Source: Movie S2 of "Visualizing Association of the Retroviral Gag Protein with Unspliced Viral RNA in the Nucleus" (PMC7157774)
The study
The authors image the RSV structural protein Gag and viral RNA in quail fibroblast cells, to ask where in the cell the two first meet before the RNA genome is packaged into virus particles.

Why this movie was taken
It is a short, cropped excerpt of a live confocal time-lapse of a transfected QT6 cell, single optical slice through the nucleus. Red: wild-type Gag-CFP. Green: NES1-YFP-MS2-NLS, a coat protein that binds MS2 stem-loops in the viral RNA (RC.V8-24xMS2; spliced and unspliced RNA are both labelled); unbound coat protein can also give diffuse green. Blue: Sun1-mCherry, marking the inner nuclear envelope, with a thin gray outline. The white circle is the authors' region of interest. One panel; scale bar 2 µm. Frames were taken about every 2 s for about 10.5 min; the caption calls this excerpt 58 to 64 s, whereas the printed clock reads 0:02:37 to 0:02:40 in the first and last usable frames. Only about four frames are distinct.

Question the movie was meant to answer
Where are the Gag and viral RNA signals in the circled region relative to each other and to the nuclear envelope, and does this change over time?

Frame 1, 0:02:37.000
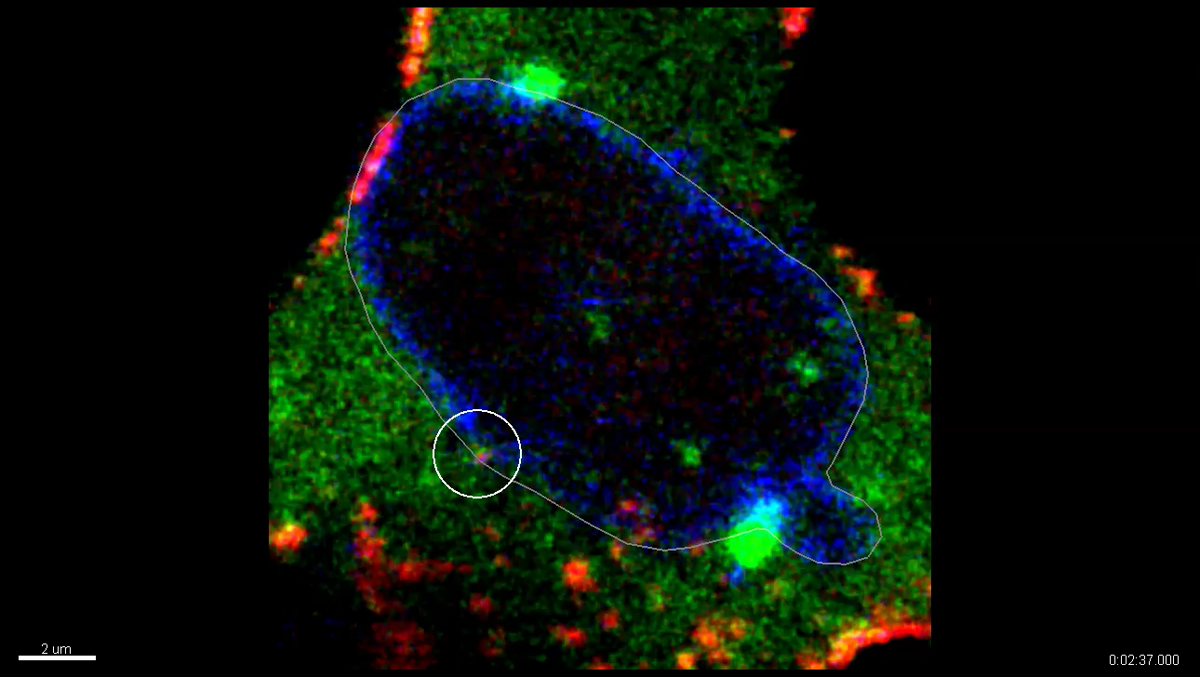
The QT6 cell is making both RSV Gag and the viral RNA that Gag must select as genome. Viral RNA is transcribed in the nucleus, and unspliced copies must exit through nuclear pores. Gag is made in the cytoplasm and assembles particles at the plasma membrane, but earlier work showed that it also passes through the nucleus, leaving by CRM1-dependent export (PMC3856414). The two could therefore first meet in the nucleus, at its envelope or in the cytoplasm.

Here, Gag is concentrated along the cell edges, consistent with assembly there, and in cytoplasmic clusters; a few small foci lie near the lower nuclear rim. Where the nucleus presses against the cell edge, a Gag stripe overlaps Sun1, so overlap in one slice does not by itself place Gag at the inner envelope. Coat protein fills the cytoplasm, probably largely as unbound protein, while several faint foci within the Sun1-bounded nucleus may be viral RNA, perhaps at transcription sites. Two much larger coat-protein accumulations abut the envelope; they could be RNA-rich or aggregated protein.

In the circle, a tiny Gag focus sits on the outer flank of the Sun1 band, about 0.1 µm inside the traced edge. Its coat-protein signal is weak, no stronger than the brighter grains of the cytoplasmic pool. This is compatible with a Gag–RNA complex at the envelope, but a single optical slice cannot prove binding, show which side of the membrane it occupies, or reveal its direction of travel.

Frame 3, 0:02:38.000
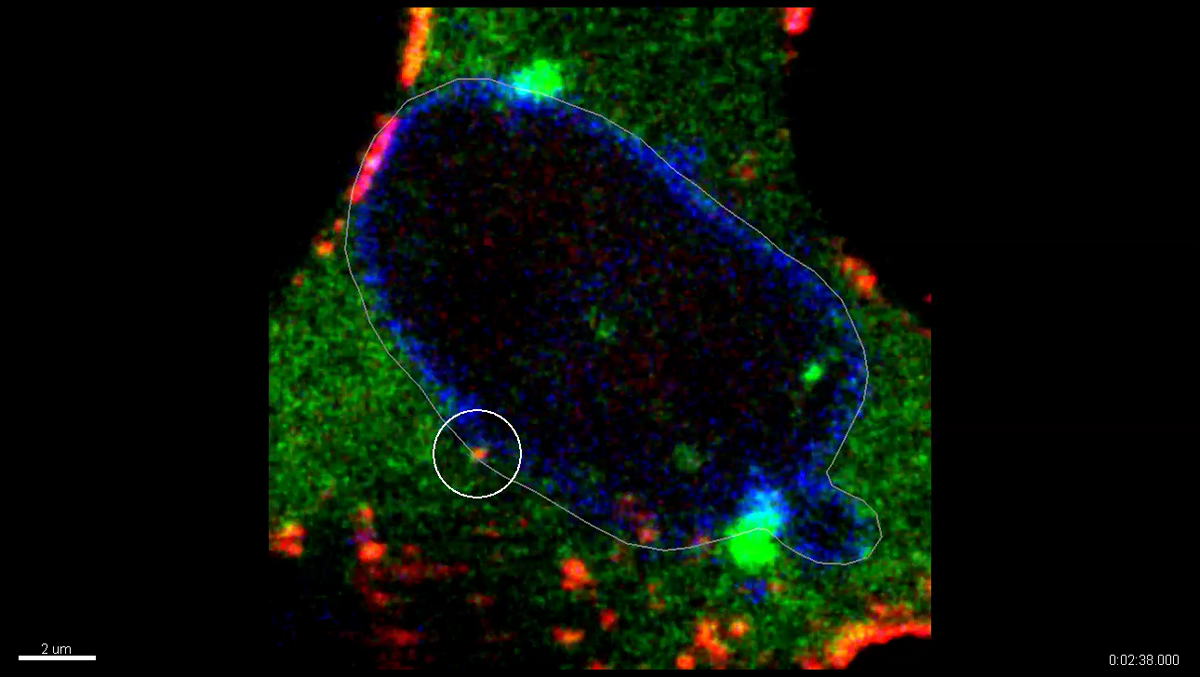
The Gag focus in the circle stays at the nuclear boundary. It brightens by roughly 40%, while the Sun1 contribution at the spot is weaker and the coat-protein signal there is almost unchanged, so the focus looks more like a Gag–coat protein mixture without having clearly gained RNA. It has shifted by only about 0.1 µm, too little to call movement. The printed clock advances one second, but the acquisition interval is about 2 s. In that time a particle diffusing as fast as cellular mRNA complexes do around nuclear pores (0.07–0.19 µm²/s, PMC4276925) would typically wander 0.7–1.2 µm, so this focus may be held at a pore or by the envelope. Pores are not labelled here and two frames cannot show export. A slight change in focal depth could explain the Gag gain and the Sun1 loss. A Gag–RNA complex remains plausible, but the coat-protein signal still hardly rises above the patchy cytoplasmic pool.

Inside the nucleus, the coat-protein focus nearest the envelope opposite the circle is brighter, the one nearest the accumulation at the nuclear neck is dimmer, and the central one stays faint. Probable RNA foci moving slightly through the optical slice would explain this without any new transcription. The large accumulations remain against the envelope.

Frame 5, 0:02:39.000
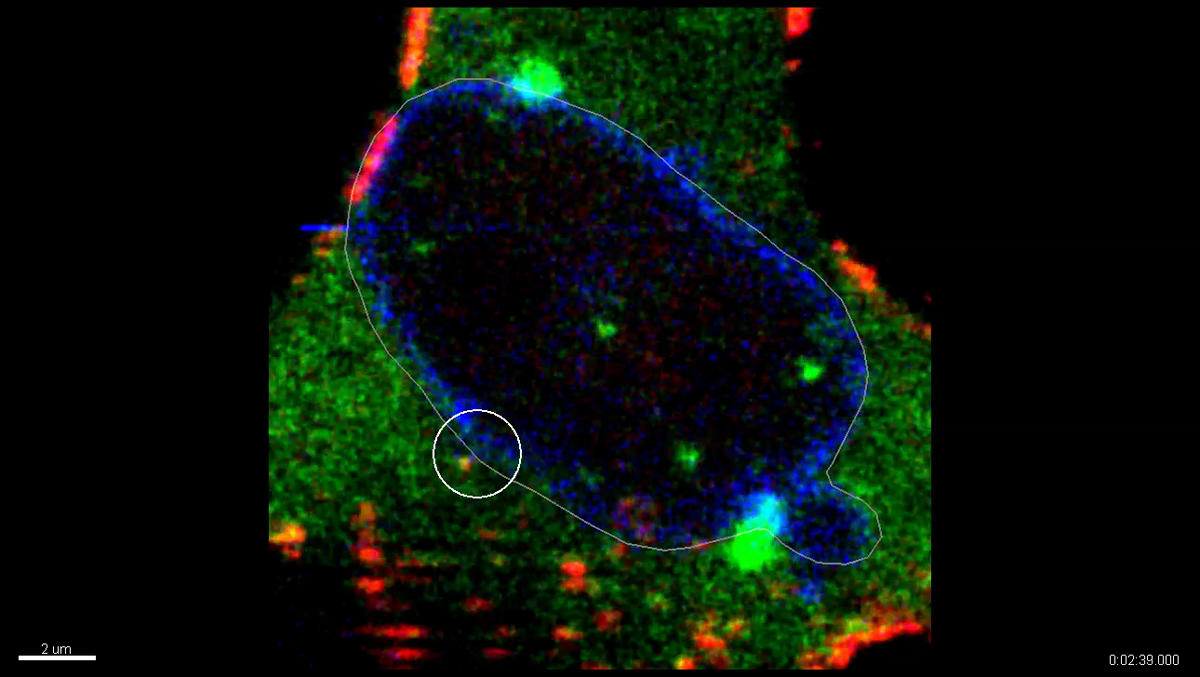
The circled Gag focus has moved about 0.4 µm outward in roughly 2 s and now lies about 0.3 µm to the cytoplasmic side of the traced nuclear edge, with coat-protein signal centred on it more closely than before. The large accumulations and the nuclear rim barely moved, so drift of the whole cell does not explain the step. Here the coat-protein signal is a compact spot that stands out better from the cytoplasmic pool. Its centring on Gag after the move strengthens the case for one Gag–RNA complex, and my earlier idea that the focus was held at the envelope now looks weaker. Release from a nuclear pore into the cytoplasm would fit; passage of cellular mRNA through a pore often takes well under a second (PMC4276925), so it could fall between frames. A cytoplasmic particle diffusing beside the envelope could equally make a step of this size. The focus was never seen clearly inside the nucleus, and its distance beyond the line is close to the optical resolution, so export remains an inference.

Inside the nucleus, the focus that had dimmed is distinct again and the faint central one has brightened, both at nearly the same places, and a fourth faint focus appears on the side toward the Gag stripe. This supports fairly fixed RNA sites, possibly transcription sites, fluctuating in focus or signal, rather than new synthesis.

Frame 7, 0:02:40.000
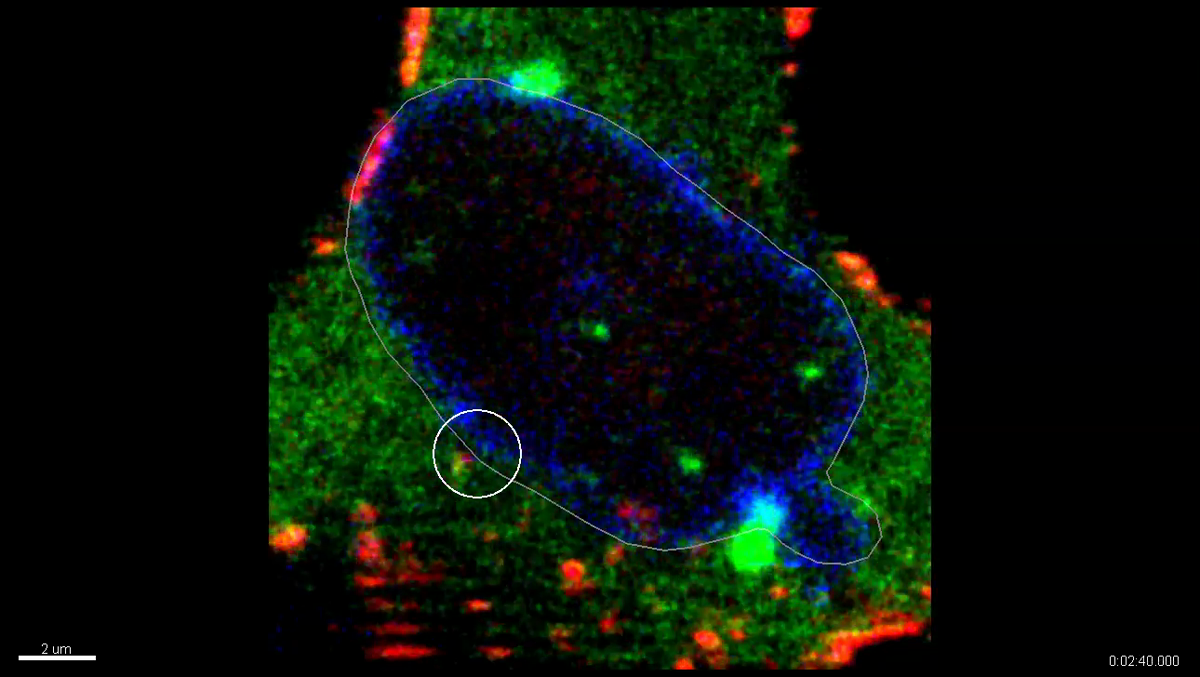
The Gag–coat protein focus stays just on the cytoplasmic side of the nuclear edge. After the roughly 0.4 µm outward step it moves only about 0.1 µm further, which is within frame-to-frame jitter, so it neither returns to the rim nor travels away. The Sun1 band here peaks 0.3–0.5 µm inside the traced line, as it did in the earlier frames, so the focus now lies about 0.7 µm from it. This supports a position outside the inner membrane, but it also means the focus was already on the outer flank of the band at the start.

The focus now has a lower Gag peak and is elongated: Gag and coat protein still overlap on its outer part, while the part facing the nucleus shows Gag with a little Sun1 signal. That split is about 0.2 µm, too small to show the complex separating, and slight motion between channel scans could produce it. Taken together, the frames fit a Gag–RNA complex leaving the nucleus, but a cytoplasmic complex lingering beside the envelope remains possible.

The three clearest nuclear coat-protein foci persist within about 0.2 µm, as expected for RNA held at fixed sites, perhaps at its DNA template. A Gag patch at the lower nuclear rim also persists, without obvious coat protein.

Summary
RSV Gag must select unspliced viral RNA as its genome. That RNA is made in the nucleus and exits through pores; Gag is made in the cytoplasm but, in earlier work, also passes through the nucleus. In this QT6 cell, Gag concentrates at the cell edges and in cytoplasmic clusters, while coat protein marks faint nuclear foci, probably viral RNA, and a diffuse cytoplasmic pool.

A small Gag focus sits on the nuclear boundary at 0:02:37 and 0:02:38, on the outer flank of the Sun1 band, with coat-protein signal hardly above the patchy cytoplasmic pool. By 0:02:39 the focus has shifted about 0.4 µm outward, to about 0.3 µm beyond the traced edge, now with a compact coat-protein spot centred on it. It remains there, elongated and with a lower Gag peak, at 0:02:40. The large accumulations on the envelope hardly move, so whole-cell drift is an unlikely cause. A Gag–RNA complex leaving the nucleus would fit. The printed clock runs at half speed: between the starts of Movies S1 and S2 it advances 29 s while the captions give 58 s. The four time points therefore span about 6 s and the step took about 2 s.

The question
Partly answered. Gag and coat-protein signals lie within about 0.2 µm of each other in the circle throughout, coincide best at 0:02:39, and are found first at the nuclear boundary (0:02:37–0:02:38) and then on its cytoplasmic side (0:02:39–0:02:40). At 0:02:40 they overlap only in part. The authors' companion rendering (Movie S4) also places a colocalization spot in the circle at all four times. This supports one Gag–RNA complex at the envelope and then just outside it, with the coat-protein evidence weakest in the first two frames.

The movie does not show where Gag and RNA first met, because the signals are already close in the first frame and never clearly inside the nucleus. In Movie S1, about 58 s earlier at its start, a focus with both signals in the same stretch of rim begins about 0.3 µm inside the traced edge, within the Sun1 band, and moves out to the line over 6 s; whether it is the same particle is unknown. Nor is export proved: the step is near optical resolution, diffusion could produce it, Sun1 marks only the inner membrane, pores are unlabelled, and one slice misses movement in depth. In a later study, a Gag–RNA complex moved to and fro along the nuclear edge before staying in the cytoplasm (PMC12421996), so a few seconds cannot settle direction.

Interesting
1. The nucleus has a small lobe, with a large coat-protein accumulation at its neck. The nuclear side of this accumulation, and part of the one on the upper envelope, overlap Sun1 in every frame, so such accumulations may deform the envelope or trap Sun1. The association is clear, but its cause is unknown; overexpression could explain it. Test: RNA FISH with lamin staining, and coat protein without viral RNA.

2. A Gag patch persists at the lower nuclear rim, about 0.6 µm inside the traced edge, with no more coat protein than nearby rim. It could be Gag without viral RNA, or with too little RNA to detect. Confidence is moderate that it persists, low on meaning. Test: super-resolution imaging with labelled pores, an RNA-binding-deficient Gag, and CRM1 inhibition.

3. Three nuclear coat-protein foci stay nearly in place and show no lasting Gag; the central one has a faint Gag signal only at 0:02:39, which may be noise. Foci at similar places appear in Movie S1. They may be transcription sites where Gag is absent, transient or too dilute to see. They lie about 1.4–4.5 µm from the traced edge, whereas viral RNA bursts in infected cells lay within 1 µm of it (PMC12421996); transfected templates might explain the difference. Confidence is moderate that they are fixed, low that Gag is absent. Test: intron or nascent-RNA FISH, transcription inhibition, and longer, more sensitive three-dimensional imaging.

